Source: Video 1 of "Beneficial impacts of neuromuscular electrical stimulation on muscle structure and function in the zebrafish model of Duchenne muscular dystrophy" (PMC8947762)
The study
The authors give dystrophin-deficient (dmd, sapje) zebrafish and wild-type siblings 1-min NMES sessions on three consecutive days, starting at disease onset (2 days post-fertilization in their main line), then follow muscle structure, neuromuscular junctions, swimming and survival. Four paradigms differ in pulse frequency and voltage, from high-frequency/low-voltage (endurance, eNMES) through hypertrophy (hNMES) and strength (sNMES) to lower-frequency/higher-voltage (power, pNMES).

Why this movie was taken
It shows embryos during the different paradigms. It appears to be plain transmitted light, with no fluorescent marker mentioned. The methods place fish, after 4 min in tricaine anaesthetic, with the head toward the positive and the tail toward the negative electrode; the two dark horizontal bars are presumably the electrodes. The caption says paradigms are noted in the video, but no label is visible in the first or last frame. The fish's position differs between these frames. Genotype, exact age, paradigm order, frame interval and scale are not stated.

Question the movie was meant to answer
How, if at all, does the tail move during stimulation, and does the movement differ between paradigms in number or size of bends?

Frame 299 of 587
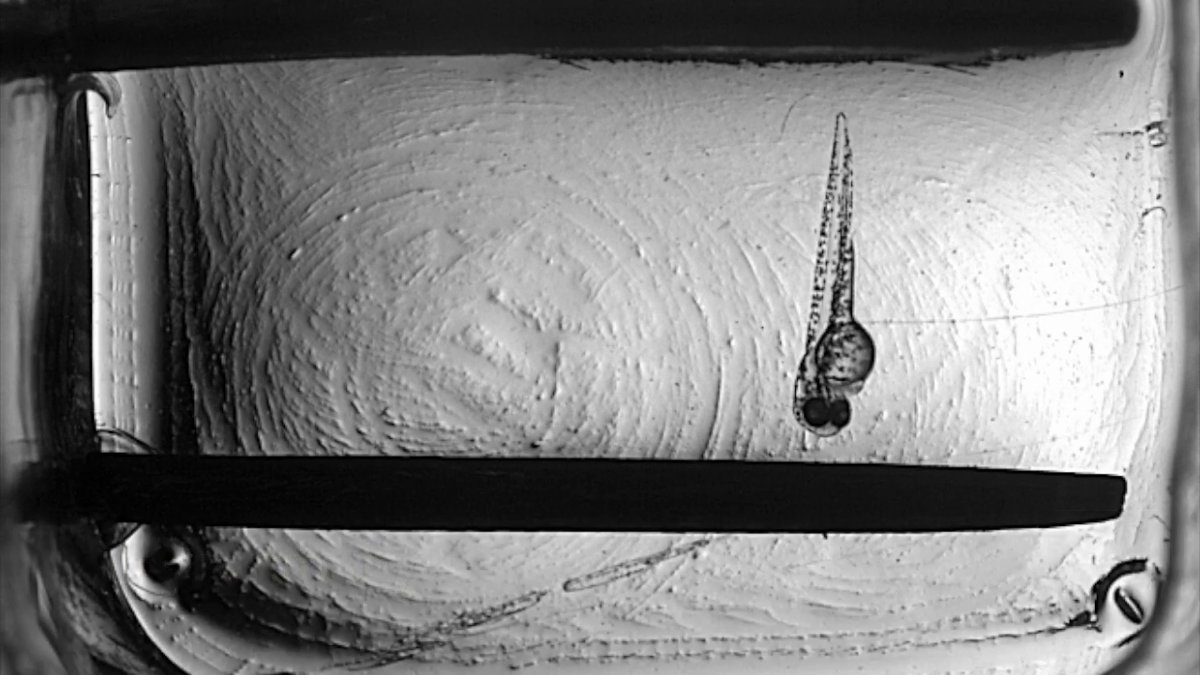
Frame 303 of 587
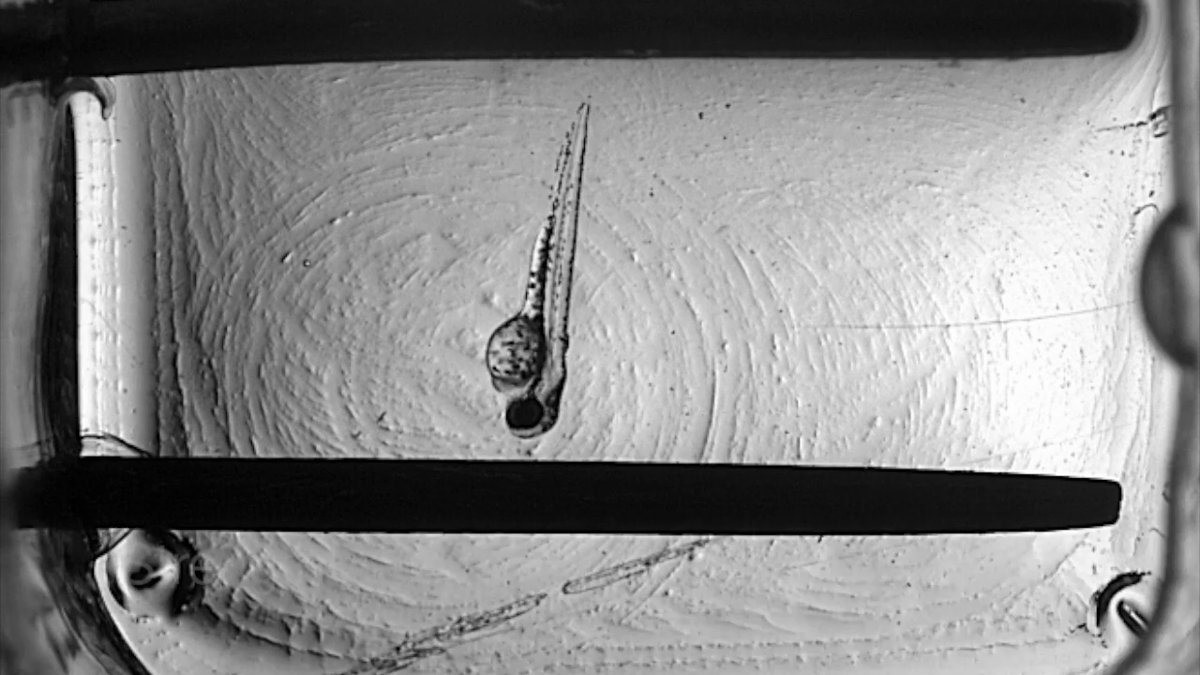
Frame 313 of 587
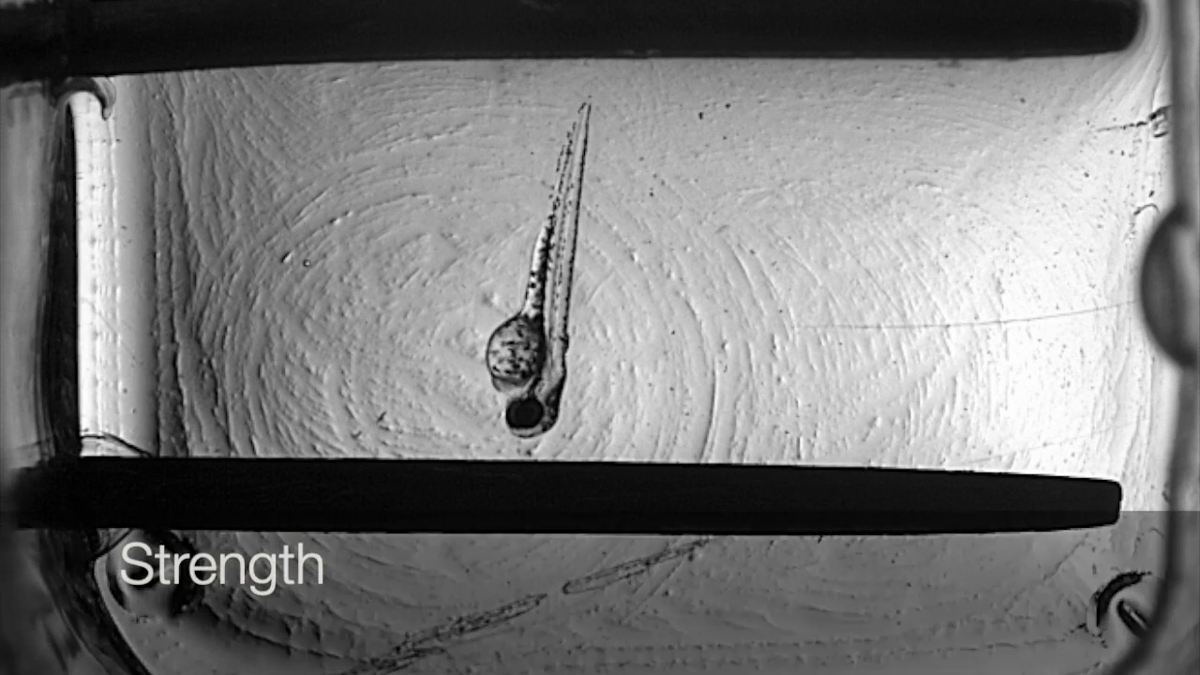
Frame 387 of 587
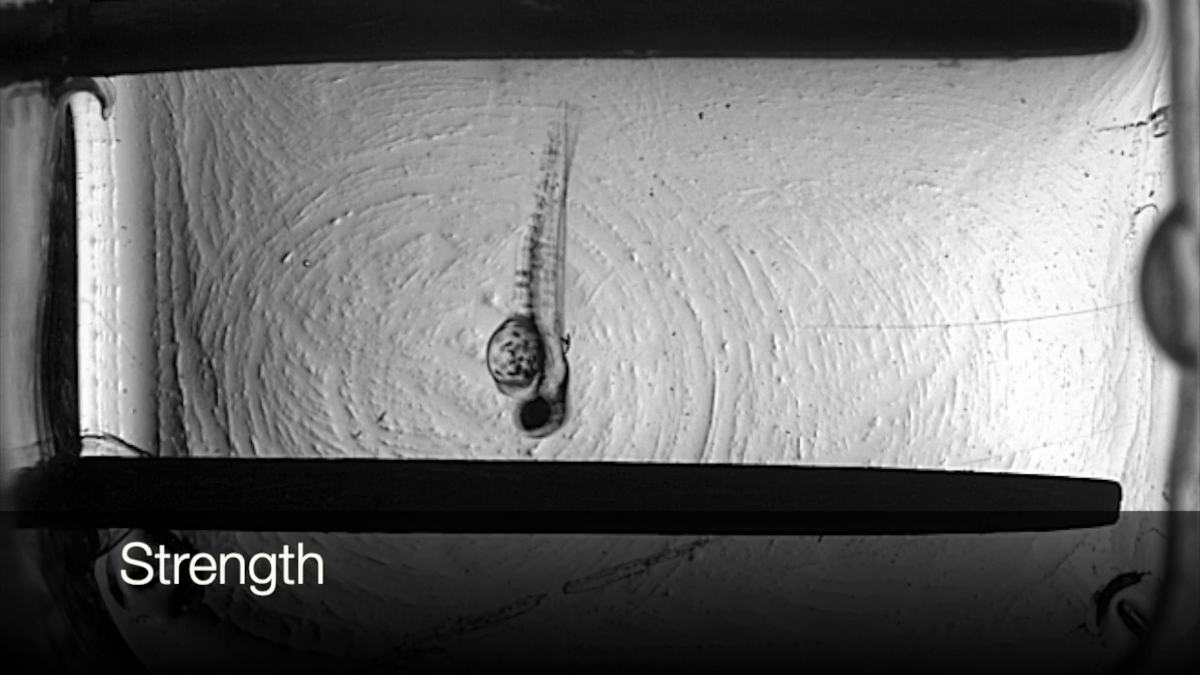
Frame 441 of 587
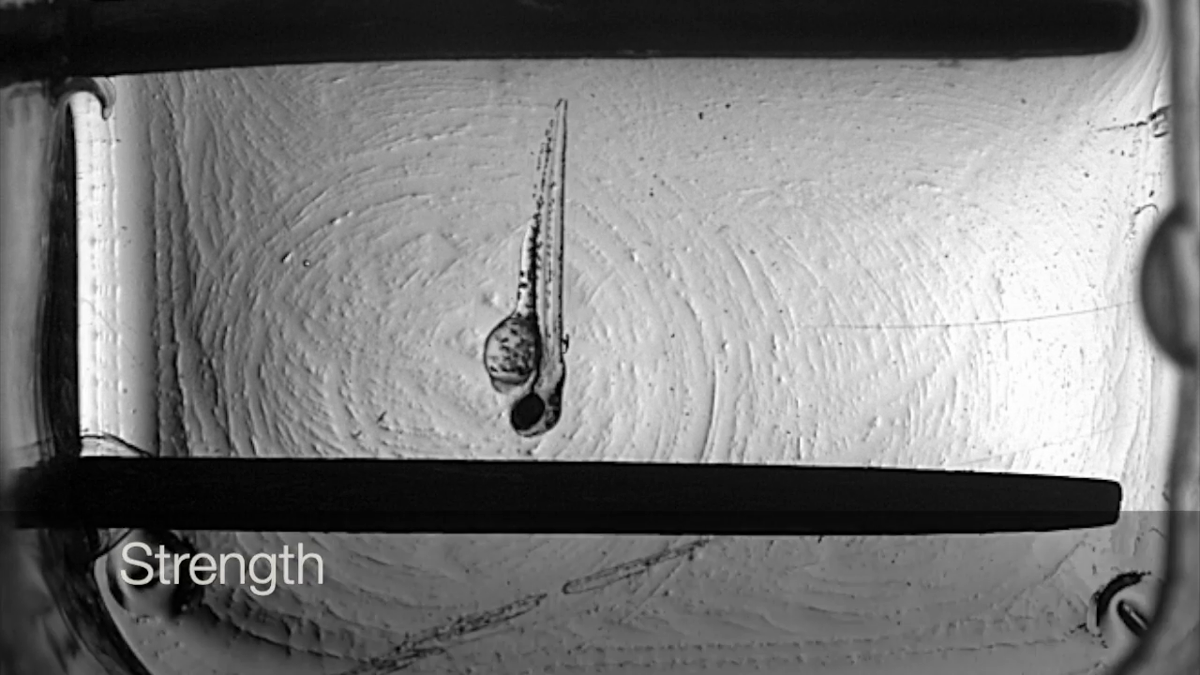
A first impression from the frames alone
Bend direction in sNMES follows where each pulse would fall within the recorded image, so the 'reversals' may be one stereotyped bend and counter-bend sampled at different delays. The notes record bends toward the yolk side at 302 and 321, the other way at 345, 369 and 387, and toward the yolk side again at 411 and 435. On the six-frame image grid, taking the frame-302 image as the one just before the image starting at 303, the twitches are 4, 4, 4, 3, 4 and 4 images apart. A regular train with a period near 3.8 images reproduces this, and each pulse then falls progressively earlier within its image. With illustrative positions of 0.7, 0.5, 0.3, 0.1, 0.9, 0.7 and 0.5 of an image, yolk-side bends occur at 0.7 and 0.5 and opposite bends at 0.3, 0.1 and 0.9. Twitches five apart (302 and 411, 321 and 435) share both position and direction. Every pulse could therefore evoke the same movement, for example a first bend followed by elastic rebound or a later contraction of the other side, with direction set by the delay to exposure. This competes with the earlier idea that a different side wins each time. Seven events cannot exclude chance, and the true period is bounded only to between about 3.7 and 4 images.

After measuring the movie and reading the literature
Some single shocks move the tail both ways
In one zebrafish embryo given regular electrical pulses, two of seven filmed twitches show the body moving first or last to each side within one event, so apparent changes of bend direction may partly reflect when a slow camera caught the twitch, but this could not be shown for the other five.

Seven twitches are visible in the strength clip, four bending toward the yolk and three away. The first reader proposed that every pulse evokes the same bend and counterbend, caught at different delays.

Two needed tests went against the strong form. With evenly timed pulses, the resting pose left in each blurred image should decline from 321 to 369 and then reset; it rises instead, and correlation with the model is negative at every feasible period. Resting pose does separate the two directions in the seven events, but narrowly in the trunk, after inspection, and not once the two power twitches are added. The decisive test, pulse-marked high-speed film, is not possible here.

The description itself stands. Images refresh every six frames, exactly the seven named images lose sharpness, and spacing is 4,4,4,3,4,4. The bends are S-shapes of two opposite senses.

A narrower form of the idea has direct support in two of seven events. Image 321 has trunk ghosts on both sides of rest (27 rows). Image 387 shows the tail to the right, while the next image shows it 4-5 px left of its earlier and later rest. Image 411 is weakly two-sided; 302 lacks a preceding reference; 345 and 369 are one-sided. So some twitches go both ways, and one blurred image cannot be trusted for direction.

Whether the sequence is always the same is unresolved. The large return swing is never seen after the three opposite bends, although a 14-16 px rest shift after 369 shows that movement was missed. The tail settles from the right after 321 but from the left after 435, both yolk-side twitches. A varying first side fits at least as well.

Mechanism is untested. The fish lies on its side with one eye visible, so image left and right are roughly belly and back, and roll may contribute. Muscle of one or other flank cannot be inferred.

Figure 1C gives 6 and 2 pulses per second; against 3.83 and 13 images per twitch this suggests about 23-26 images per second and roughly fivefold slow playback, an inference only.

The paper describes beat number and size, not direction. Electrically evoked bend and counterbend within 21 ms is known in escaping larvae (PMC11930232); tricaine blocks escape but spares direct contraction (PMC4121177). What remains is a small, mainly cautionary case: one fish, two clear events.

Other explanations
1. The first movement goes to different sides on different pulses, sometimes followed by a return (about 40%, now at least as likely as a fixed sequence). For: settling sign differs between two yolk-side twitches; 2 of 2 power twitches differ in sense; the opposite bends form one block in time; direction after an electric-field pulse was unpredictable in PMC11930232. Against: nothing decisive.
2. Rolling about the long axis or contact with the well, with direction depending on pose (15%). For: side-lying fish; rest pose shifted 14-16 px. Against: the direction change (345) precedes the shift and ends after it.
3. Many pulses missed because exposures are short and the true rate is about 5 per second (10%). For: 6/4.75 and 6/22.8 give the same beat; no rate found. Against: twitch images span rest and movement; S:P spacing 3.4 is near 3.
4. Compression or blending artefact (<3%). Background stays sharp; quiet images score about 0.
The remainder is a single stereotyped sequence, about 30%.

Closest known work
Nearest: PMC11930232 (opened by search terms). Electric-field pulses evoke C-bend (0-11 ms) then counterbend (11-21 ms) in free 5 dpf zebrafish filmed at 10,000 frames/s; direction unpredictable. Same: electrically evoked movement to both sides within about 21 ms. Differs: Mauthner-driven escape, no tricaine in passages read.
PMC4121177 (opened by search terms): 0.61 mM tricaine blocks neural escape; direct stimulation gives one contraction and relaxation per train. Same dose; differs in pulse trains and in not reporting direction in passages read. It argues against a neural counterbend here.
PMC4096842 (opened by search terms): stimulation to detach fibres; no bend direction in passages read.
PMC12180146: opening only, not opened.
Left as new: two-sided movement in 2 of 7 twitches of one fish in an NMES movie whose stated protocol uses tricaine.

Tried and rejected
Phase timetable over all feasible periods and offsets: rejected. Rest weight as a general marker of direction: separates 7 strength events, fails on adding 2 power events. Fixed settling direction after yolk-side twitches: not found (right after 321, left after 435). Row centroids mix poses; joint pre/post regression unstable when poses coincide. The reader's cyclic ordering: 3 of 35 random labelings are as orderly; a single block in time, 5 of 35. Hypertrophy deflections too small for a phase test. First run of the power two-sided test crashed, rerun in a check. High-speed, pulse-marked test impossible with this file.

